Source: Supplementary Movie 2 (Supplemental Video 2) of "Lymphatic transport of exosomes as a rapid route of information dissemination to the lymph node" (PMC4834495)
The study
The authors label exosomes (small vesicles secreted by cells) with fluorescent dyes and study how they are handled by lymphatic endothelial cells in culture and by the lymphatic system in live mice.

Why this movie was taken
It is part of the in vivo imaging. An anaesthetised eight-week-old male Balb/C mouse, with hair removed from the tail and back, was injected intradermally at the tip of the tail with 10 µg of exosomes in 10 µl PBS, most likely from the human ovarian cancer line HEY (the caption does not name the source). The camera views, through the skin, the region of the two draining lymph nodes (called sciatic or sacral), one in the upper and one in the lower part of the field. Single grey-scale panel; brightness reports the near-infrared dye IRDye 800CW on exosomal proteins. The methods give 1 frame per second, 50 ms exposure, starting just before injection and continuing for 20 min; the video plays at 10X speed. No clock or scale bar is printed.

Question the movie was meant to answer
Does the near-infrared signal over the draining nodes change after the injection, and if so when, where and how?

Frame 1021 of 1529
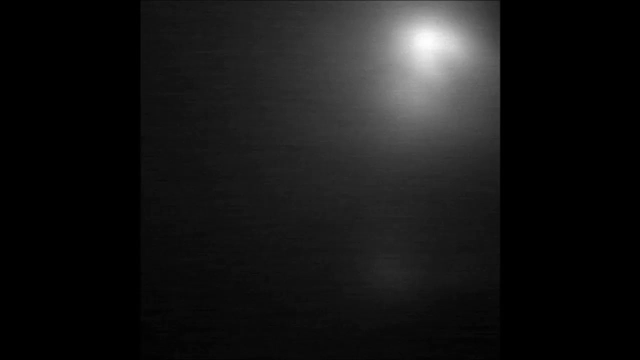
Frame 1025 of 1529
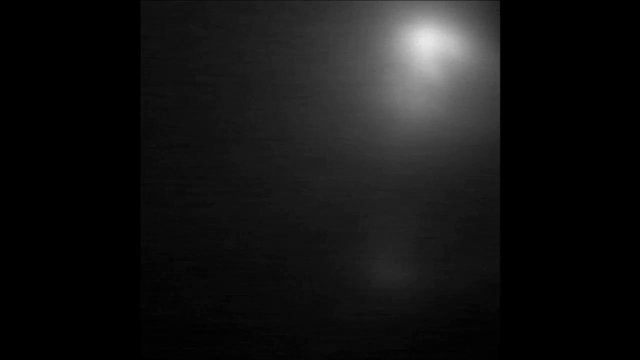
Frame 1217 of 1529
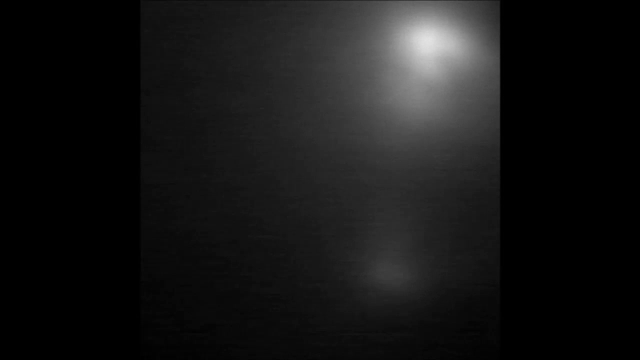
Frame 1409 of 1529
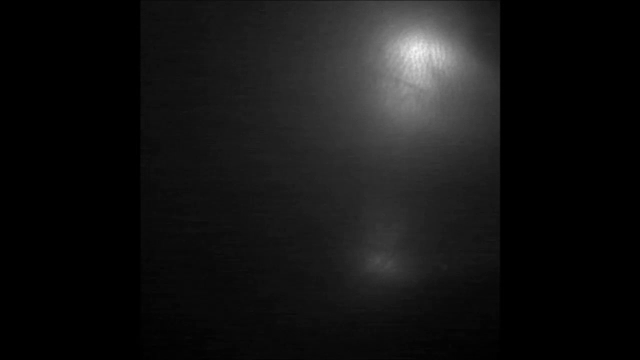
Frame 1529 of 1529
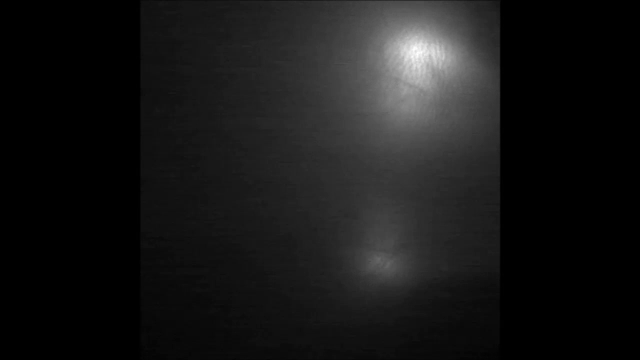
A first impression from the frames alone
Transient vessel-like line brightens just before the lower node gains, showing its own supply. Seen: a faint line from the border to the lower node brightens at about 1450-1459 and is gone by about 1471, while the node gains and keeps about two-fifths more signal. A weaker border glow at about 1189-1192 precedes the earlier step. The upper node does not brighten at these moments. This is the most direct evidence in the movie for a bolus in an afferent vessel, and it argues against transfer from the upper node. A step with a clearing line also means the node retains what the vessel passes on.

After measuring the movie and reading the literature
A dye pulse runs into the lower node
Once, late in the film, a faint pulse of dye runs along a line from the edge of the picture into the smaller lymph node, which jumps in brightness and stays brighter while the line clears, so that jump did not come from the larger node.

Lymph from a mouse tail runs in two collecting vessels, each said to feed its own node. Is the faint line seen late beside the lower node a pulse in that node's own supply?

What could not be tested comes first. Nothing in the film proves that the line is a lymphatic, and the sequence of line, then node step, is clean in 1 of 8 lower-node steps.

For that one event the answer is very probably yes. A ridge starts at the right border at about 1450, reaches the node by about 1460 and largely fades. Half-rise times run in order from border to node, and this survives added noise and subtraction of a neighbouring band. The outer line then returns to within about 1.5 grey levels of baseline while the node keeps a gain of 40% over local background. The upper node is flat, the picture does not shift and the scaling does not change. A skin edge lit by the node would brighten after it and stay bright; this line brightens first and clears.

The claim does not extend to all steps. A significant rise precedes 2 of 8 steps and a fall follows 3 of 8. The glow before the 1198 step is diffuse and its front is only weakly ordered. The step at 1342 shows a fall but no ordered front. The step at 1024 is large, has no precursor, and coincides with a sudden drop in the upper node, so lighting or movement may contribute. A peak in the line region at 1243 comes with an upper-node gain and is probably scattered light. Without the last event the pre-step rise is not significant (p = 0.08); the post-step fall still is (p = 0.009), but not without the last three (p = 0.08), and the control patch is not perfectly flat. Small early pulses may simply be too dim to see.

In Supplementary Movie 1 one of two tail vessels carries a bolus that crosses the field and clears, in 1 of 3 rises examined. It shows no node.

The source paper already assigns each vessel to a node, counts packets, and shows a vessel entering a dominant node (Fig. 5a). Its example non-dominant node climbs mostly smoothly (Fig. 4d). Later work shows that contractions make packets and that each node's dye follows its own vessel's flow. What I did not find is one pulse followed into the weaker node with its matching step. The retention claim rests on only about 70 remaining frames. This is a direct but single view of expected physiology; slow loading and dumping remains a weak possibility.

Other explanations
1) Fixed skin or shadow edge lit by the node, about 4% for 1459: the line does lie along a dark boundary, but it brightens first, from outside in, and dims while the node stays bright.
2) Scattered light from the upper node, under 3% for 1459 (upper node flat), but it is the likely cause of the line-region peak at 1243, where the upper node gains 20.5 and the lower only 2.3.
3) Rescaling, lighting or movement, about 3% for 1459 (slope 0.993, shift 0.1 px or less); not excluded at 1024, when the upper node falls 18.7.
4) Transfer of dye from the upper node, under 3% for 1459: the front starts at the right border. A slow steady flow between nodes, or transfer at other steps, is not excluded.
5) Border light or tail movement, about 5% for 1459, about 25% for the diffuse glow at 1189.
6) Backflow from the node, under 2%: wrong direction.

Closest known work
Nearest: PMC4834495 (source, opened): own-vessel drainage, packets, and a vessel entering a dominant node (Fig. 5a). Left as new: one pulse followed into the non-dominant node with a matching lasting step (1 event).
PMC6639358 (opened, passages): contraction creates NIR packets; the two tail nodes hold dye according to their own vessel's flow and this shifts after dominant-vessel ligation, so separate supply is already argued; live steps not seen in those passages.
PMC3744037 (opened, passages): rat tail, two parallel collectors with separate packet frequency and velocity and their draining nodes; no live node steps in those passages.
PMC3239381 (opened, passages): NIR-ICG flow to popliteal node; no pulse-to-step matching in those passages.
PMC8123113 (opened, passages): separate downstream nodes of the two tail vessels; no arrival dynamics.
PMC5935665 (opened, passages): hindlimb routes to popliteal and sciatic nodes; anatomy.

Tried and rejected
Skin edge, rescaling, drift and upper-node transfer were tested and rejected for 1459 only. A precursor at every step: came out against (2 of 8). An inward front at seven of the steps: clear at 1, weak at 1198, suggestive at 871, not reliable at 4. Line peaks followed by lower-node steps: of six peaks, 859, 1189 and 1459 are followed by gains of 5.0, 8.3 and 15.3; 772, 1096 and 1243 by only 1.2-2.3, two of these with upper-node gains. Control patch: small falls, but its p values are not clean (0.04 overall, 0.005 without the last three, driven by 1024), so the pooled fall test is only supportive. In an earlier pass I called the load-and-dump reading about 60% likely; these tests lower it to about 20%. Mass balance not established: peak line signal 16,800 against node gain 68,000. Speed in mm/s not claimed. A travelling pulse was not found in the dominant vessel of Movie 1 (lag 0).

